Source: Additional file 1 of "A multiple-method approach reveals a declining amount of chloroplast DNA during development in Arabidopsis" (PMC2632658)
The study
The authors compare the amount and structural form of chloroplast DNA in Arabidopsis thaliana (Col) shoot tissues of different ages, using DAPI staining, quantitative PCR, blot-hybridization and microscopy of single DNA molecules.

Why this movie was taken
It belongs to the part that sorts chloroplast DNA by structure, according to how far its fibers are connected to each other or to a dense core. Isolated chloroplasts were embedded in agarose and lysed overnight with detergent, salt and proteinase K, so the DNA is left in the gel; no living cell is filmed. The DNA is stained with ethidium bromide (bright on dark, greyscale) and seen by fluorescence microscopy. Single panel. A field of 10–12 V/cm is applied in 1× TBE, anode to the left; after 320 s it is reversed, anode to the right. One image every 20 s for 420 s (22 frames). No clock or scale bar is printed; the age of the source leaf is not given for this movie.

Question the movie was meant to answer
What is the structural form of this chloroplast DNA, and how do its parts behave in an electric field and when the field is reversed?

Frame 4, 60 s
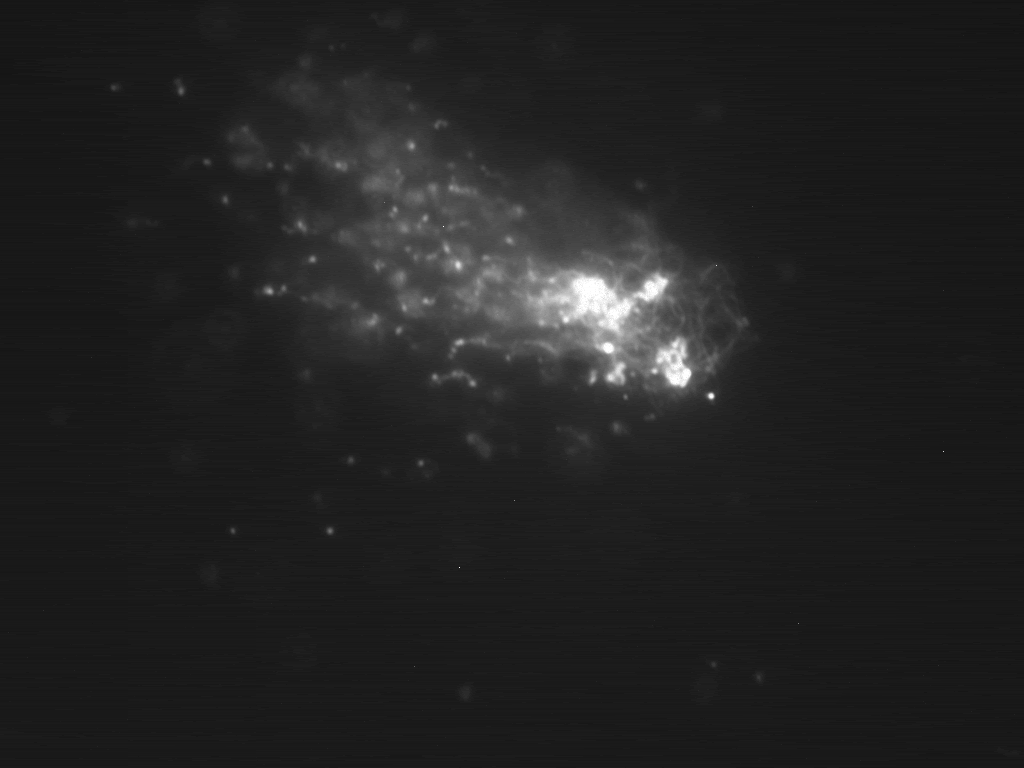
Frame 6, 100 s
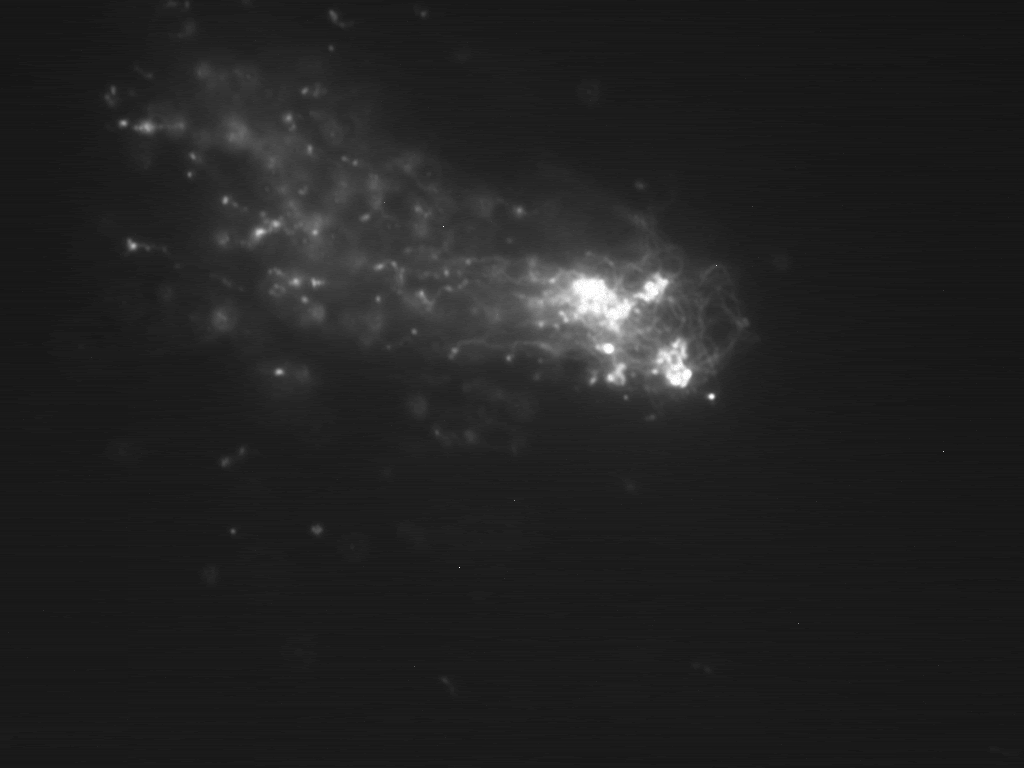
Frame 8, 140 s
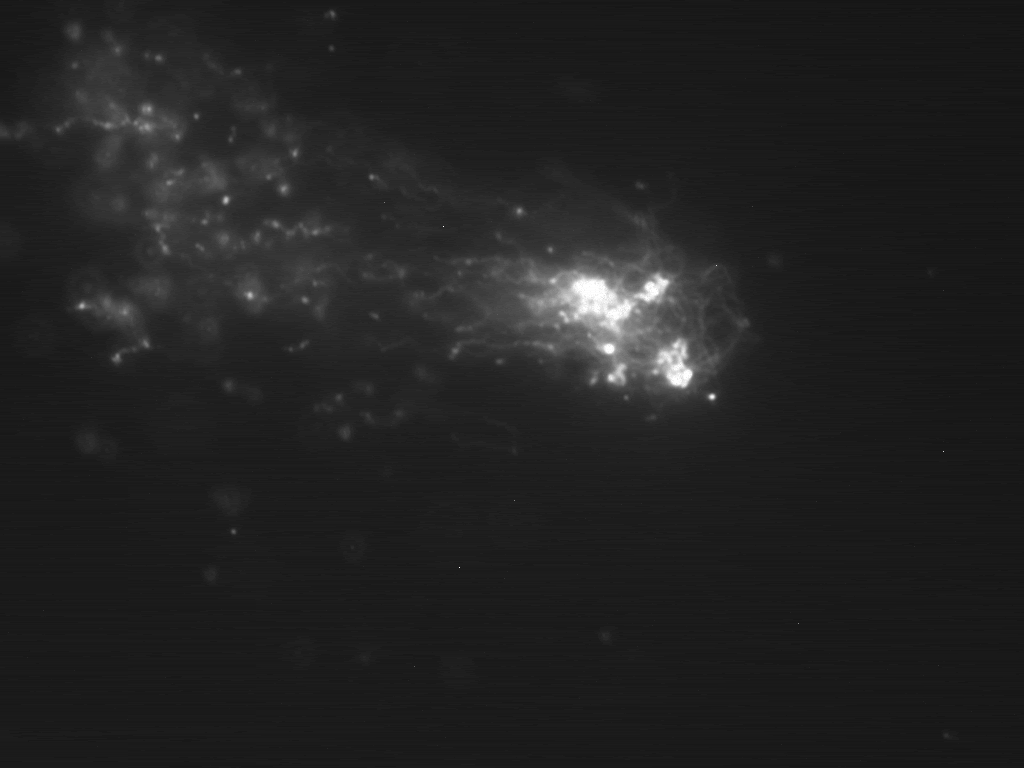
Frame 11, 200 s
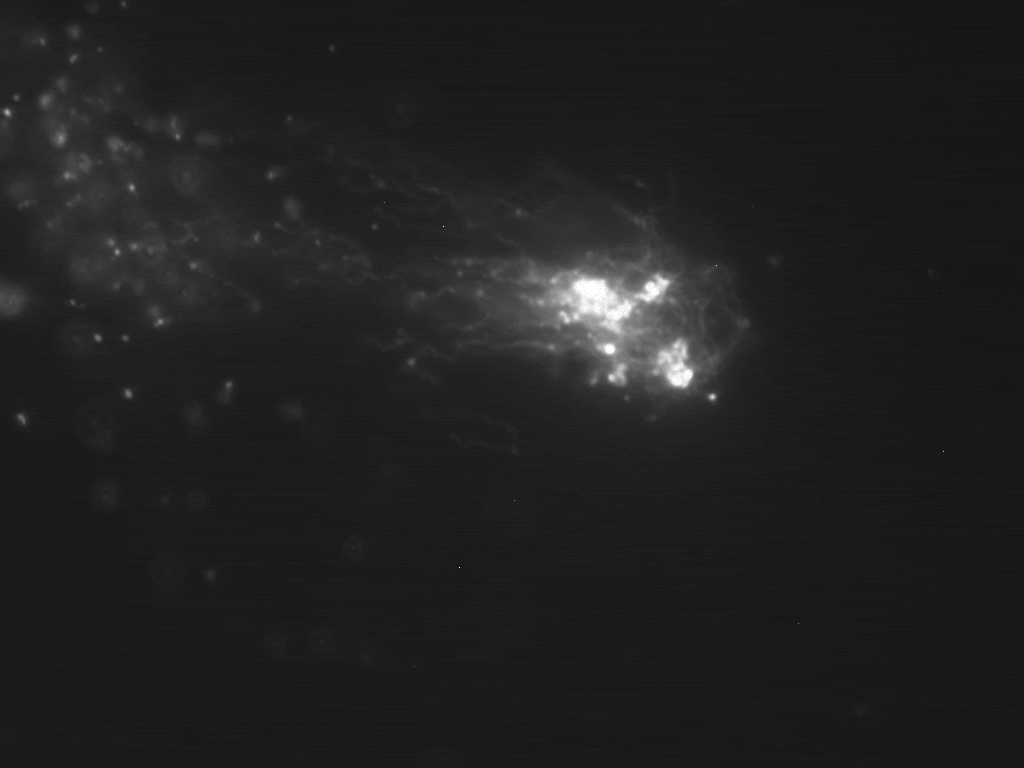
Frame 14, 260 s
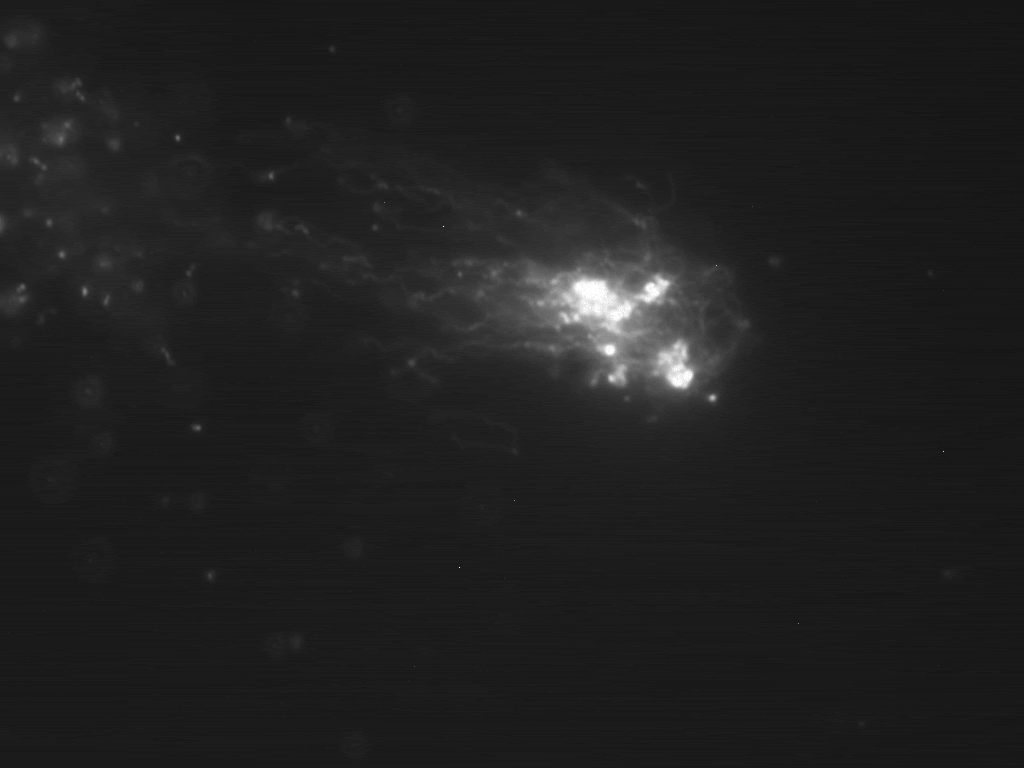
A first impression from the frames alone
The core resolves into a set of compact, roundish bodies of broadly similar size. Seen: at 0 s the core is one saturated mass. From about 40 s it separates into a main lump, a bar with two or three lobes, a small lobed cluster, one round isolated body and a granular lump on the original cathode side. These persist in both field directions while fibers around them come and go. Known: plastid DNA is packaged in discrete nucleoids. Inference: the bodies could be remnants of individual nucleoids that kept local compaction after detergent and proteinase K, through resistant protein, recombination junctions, trapped circles or tight tangles. The core would then be an array of units, not one continuous knot. Saturation and blur could make unrelated lumps look alike.

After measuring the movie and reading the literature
Chloroplast DNA clump contains several unequal, stationary dense lumps
In one filmed clump of chloroplast DNA, an electric field pulls loose DNA away and uncovers six bright lumps that stay in place but differ greatly in size, and the movie cannot tell whether any of them was a natural packaging unit.

What is missing comes first. Whether these lumps are nucleoid remnants needs unsaturated optical sections, a DNA standard, protein or enzyme tests, and counts matched to intact chloroplasts. None can be run on this file, which is the paper's only movie and shows one structure.

Chloroplast DNA was left in agarose after detergent, salt and proteinase. As the field draws loose DNA away, six dense bodies can be scored: a main lump, a bar, a granular lower-right lump, a round body, a small lobed cluster and a dot. Five of six keep their pattern from the end of the first field direction to the end of the second (0.97-0.99), while fiber zones fall to 0.07 and 0.33; the main lump gives 0.78, so part of it deforms. Separations change by only about 2 pixels.

Three parts of the first reading fail or shrink. The bodies do not arise from the core: five of six are already recognisable at 0 s, the round body falling short of its control. They are not of similar size: with each cut at its own level, areas differ 9-17 fold even without the dot, at all five times tested, and the number of bodies depends on smoothing. Only two of six are round; the lower-right lump is a mesh with a hole.

I favour a multi-core complex of tangles or branched nodes. The support is partial: brightness beside the body swings with the field at only two of six, the main and lower-right lumps. The bar is ambiguous, and the round body, lobed cluster and dot show no such swing. These three could be compact DNA, residual nucleoids or debris. Unequal size does not refute nucleoids, whose DNA content varies, but the lysis should have removed most packaging protein. Several plastids adhering in the plug would also give unequal cores. Saturation, softening focus and fading limit every size estimate.

The source paper already says some Class I forms consist of 'many fibers connected to multiple cores', citing this movie. Figure 5 shows Class I cores with fibers, and Class II panels with several unequal bodies; Figures 1 and 3 show nucleoids only in fixed sections. The same laboratory's review describes a mitochondrial DNA complex with two bright nodes joined by a fiber. What is seen is thus already reported; what is added is that the bodies in this one structure are stationary and unequal. Their identity is untested.

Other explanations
1. Remnants of individual nucleoids (first reader). FOR: nucleoids are compact and multi-copy and need not be equal, since DNA amount varies even within one plastid; unequal size therefore does not refute this. The compact, tailless round and lobed bodies could be such units. AGAINST: overnight lysis at 48 C in 1 M NaCl, 1% sarkosyl, proteinase K should remove most protein packaging; the large lumps are irregular; no body is calibrated (0 of 6) or matched to a nucleoid. About 0.1 for the array.
2. Several plastids adhering in the plug, one or more cores each. FOR: frame-1 signal is about 5.5e6, crudely 2000 times a typical mobile spot; plastids range 0.9-172 genomes, which would give unequal cores. AGAINST: no scale, no plastid outline; bright material joins main lump and bar. About 0.2; compatible with a multi-core description.
3. Non-DNA or incompletely lysed debris. FOR: dot, and less so round and lobed bodies, are compact without a field-following flank. AGAINST: the main and lower-right lumps have swinging flanks. About 0.4 for the dot, 0.05 for the array.
4. Saturation and blur alone. They make size and roundness unreliable but do not give pattern correlations of 0.97-0.99 in 5 of 6 bodies, including the unsaturated lobed one. About 0.03.

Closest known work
Nearest: PMC2632658 (opened, source). Same movie, already described as fibers on multiple cores; differs in giving no core sizes and no nucleoid reading.
PMC4624840 (opened in passages): Fig. 1 legend describes a liverwort mtDNA complex with 'two bright nodes of fluorescence that are connected by a bright fiber', and maize multigenomic ptDNA complexes. Same kind of structure; differs in organelle/species and in using PFGE well-bound DNA.
PMC4154389 (opened in passages): compact nucleoids, 4-7 copies each in beet, variable DNA within a plastid; not lysed in-gel DNA.
PMC6123815 (opened in passages): living Chlamydomonas nucleoid network with compact core; protein-packed, alga.
Found, not opened: PMC4154442, PMC2923531, PMC4246179. Older primary papers (Bendich & Smith 1990, Oldenburg & Bendich 1998/2004, Rowan 2004) known only as citations.
Left as new: only the measurement that the bodies are unequal and stationary in this one structure, and an untested guess at their identity.

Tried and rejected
Equal-unit test by fixed threshold, watershed and body-specific half-maximum: all against similar size. LoG granule scale: most peaks at sigma 2-3 px, near the point-like dot's 2.1-2.8, so possibly optical blur; not used. Micrometre conversion from Figure 5: dropped, panel-to-movie scale unknown. DNA per body: dropped, saturated and uncalibrated. Whole-core shift at reversal (-7.6 px): driven by fibers, not used. Duplicate-frame test: none found. Flank test of fiber attachment: supports 2 of 6 bodies only.

